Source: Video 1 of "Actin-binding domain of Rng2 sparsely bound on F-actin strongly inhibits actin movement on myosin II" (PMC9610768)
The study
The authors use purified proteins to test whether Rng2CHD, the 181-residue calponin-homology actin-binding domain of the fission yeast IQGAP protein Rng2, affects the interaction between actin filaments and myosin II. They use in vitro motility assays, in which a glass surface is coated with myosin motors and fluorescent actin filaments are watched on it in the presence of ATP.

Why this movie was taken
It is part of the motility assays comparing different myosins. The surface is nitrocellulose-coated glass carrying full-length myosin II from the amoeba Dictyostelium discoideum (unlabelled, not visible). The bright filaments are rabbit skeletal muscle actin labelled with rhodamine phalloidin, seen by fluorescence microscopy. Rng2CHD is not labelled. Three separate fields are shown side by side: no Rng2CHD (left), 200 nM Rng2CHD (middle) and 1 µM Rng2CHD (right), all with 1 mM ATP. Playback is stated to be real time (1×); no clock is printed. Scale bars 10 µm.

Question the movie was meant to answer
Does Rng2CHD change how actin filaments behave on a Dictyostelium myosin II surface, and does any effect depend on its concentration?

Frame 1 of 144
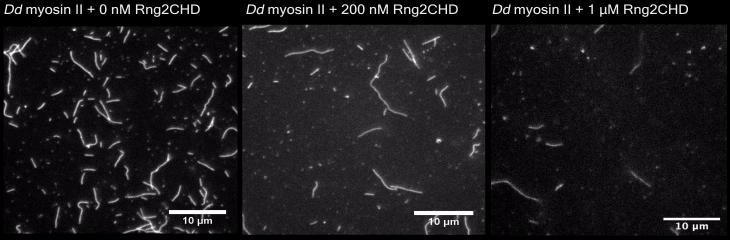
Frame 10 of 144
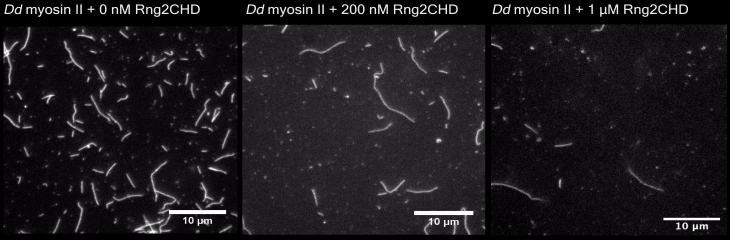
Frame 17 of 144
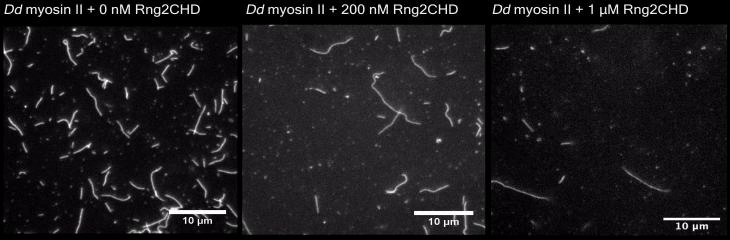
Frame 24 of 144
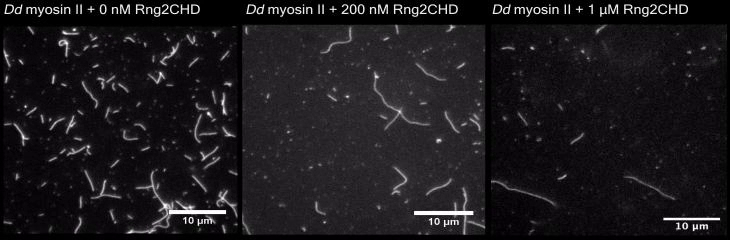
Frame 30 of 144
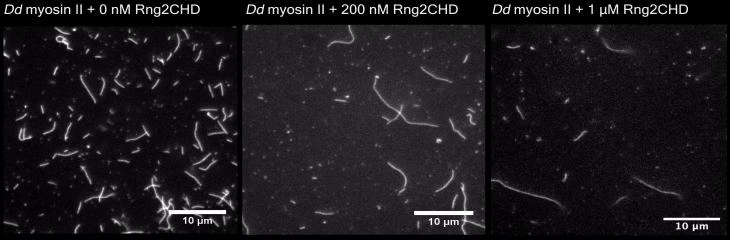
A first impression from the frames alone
Rng2CHD slows Dictyostelium myosin gliding about twofold only at 1 µM and does not arrest it. Seen: filaments glide in every field until the end. My notes give typical advances of about 1.6 µm per 8 frames in the control, 1.5 µm at 200 nM and 0.8 to 1 µm at 1 µM. The companion skeletal HMM movie, as recorded in the summary, nearly stops at 50 to 200 nM. Inference: the effect of Rng2CHD on actin depends on which myosin reads the filament, so it is unlikely to be a simple roadblock, which should hinder both motors. Limits: one field per dose, about 30 tracks at 1 µM, and motor density is uncontrolled.

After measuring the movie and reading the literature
Actin glides somewhat slower at high Rng2CHD
In one field on amoeba myosin II, filaments still attached at the highest Rng2CHD dose glide more slowly (clearly so only for the shorter ones) but mostly keep moving, at a dose where the paper reports filaments letting go and plots no speed.

The tests that would prove a cause (washout over one field, repeat chambers, measured motor density) cannot be run on this movie. What follows is one field per dose.

Dictyostelium myosin II keeps actin moving at Rng2CHD doses that nearly stop it on skeletal myosin. The first reader added that speed falls twofold, only at 1 µM.

Slowing is seen. All 22 moving tracks of 1.2 µm or longer at 1 µM are below the control median; the median is 1.06 against 1.60 µm per 8 frames, ratio 0.66. Motion along the filament axis gives 0.54, from six filaments, one of which nearly stalled. At 200 nM the ratios are 0.87 and 0.94, so little or no slowing.

Twofold is too strong. Filaments of 1.2-3 µm are clearly slower (1.01 versus 1.81; 10 and 98 tracks), but those of 3 µm and more are not clearly so (1.08 versus 1.30, p=0.10), and at 3-5 µm there is no slowing. Five cleanly tracked filaments matched for length give 0.45-0.94, median 0.75. Long control filaments merge in the crowded field, which may hide part of the gap. The same tracker finds near-zero motion on skeletal HMM at 50 and 200 nM.

More than speed changes at 1 µM: front ends flap, sideways motion relative to axial rises from 0.10 to 0.24, and a short filament lifts off near frame 67. This suggests filaments held by too few strongly bound heads. That is inference. The slow 21-24 µm filaments and the weak length correlation (0.2) speak against it, and a sparsely coated chamber would look alike.

The paper already gives most of this: no significant slowing to 500 nM, sideways sliding, detachment at 1 µM, and an explanation for the two myosins' difference. It shows Dictyostelium HMM losing its signal on actin at low Rng2CHD. It does not plot speed at 1 µM; its 500 nM histogram already leans slightly slow.

The reader's inference is half right. The effect depends on the myosin, seen between these Dictyostelium and skeletal movies. That does not exclude a roadblock: about half of the subunits would be occupied at 1 µM (from Kd 0.92 µM), and nothing here tests crowding.

Left as new is one rough speed from one field. It is ordinary and mostly explained by the authors.

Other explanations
1. Lower motor density or activity in the 1 µM chamber, unrelated to Rng2CHD (about 20%). Same signs expected; one field only. Against: the paper reports detachment as the general result at 1 µM.
2. Steric crowding (about 10%, or as a contributor). About 52% of subunits would be occupied at 1 µM (my calculation, Kd 0.92 µM). The paper's argument against steric block concerns sparse binding on skeletal HMM. Different sensitivity of two myosins does not exclude a roadblock. Nothing here tests it.
3. Measurement or selection (about 15%). Few filaments; length-matched gap shrinks to 0.75 (5 of 5 below 1); equal frame intervals between panels assumed (no clock; Methods 4 fps). Against: the axial measure agrees on direction, and end flapping should overestimate speed.

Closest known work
PMC9610768 (source, opened): nearest. Same movie, myosin-dependent effect, no significant slowing at 100-500 nM, sideways sliding, detachment at 1 µM. Left as new: only a rough speed for filaments still attached at 1 µM.
PMC8560993 (opened by keyword): skeletal gliding speed rises with head number to a maximum. Same principle; no Rng2CHD or Dictyostelium myosin.
PMC8315802 (opened by keyword): the same domain bends membrane-bound actin into rings that muscle myosin contracts; no gliding speeds in the passages found.
PMC11338116 (abstract only): tropomyosins reduce the number of filaments gliding on Myo1C; different protein and motor.

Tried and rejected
First tracking run gave no output and was rewritten. Body-overlap end tracking gave few observations at 1 µM. Speckle correlation failed on the 200 nM filament. Uniform twofold slowing was rejected after length matching. My myosin V and skeletal control speeds are unreliable because of overlaps and fast motion. Duplicated frames: none.

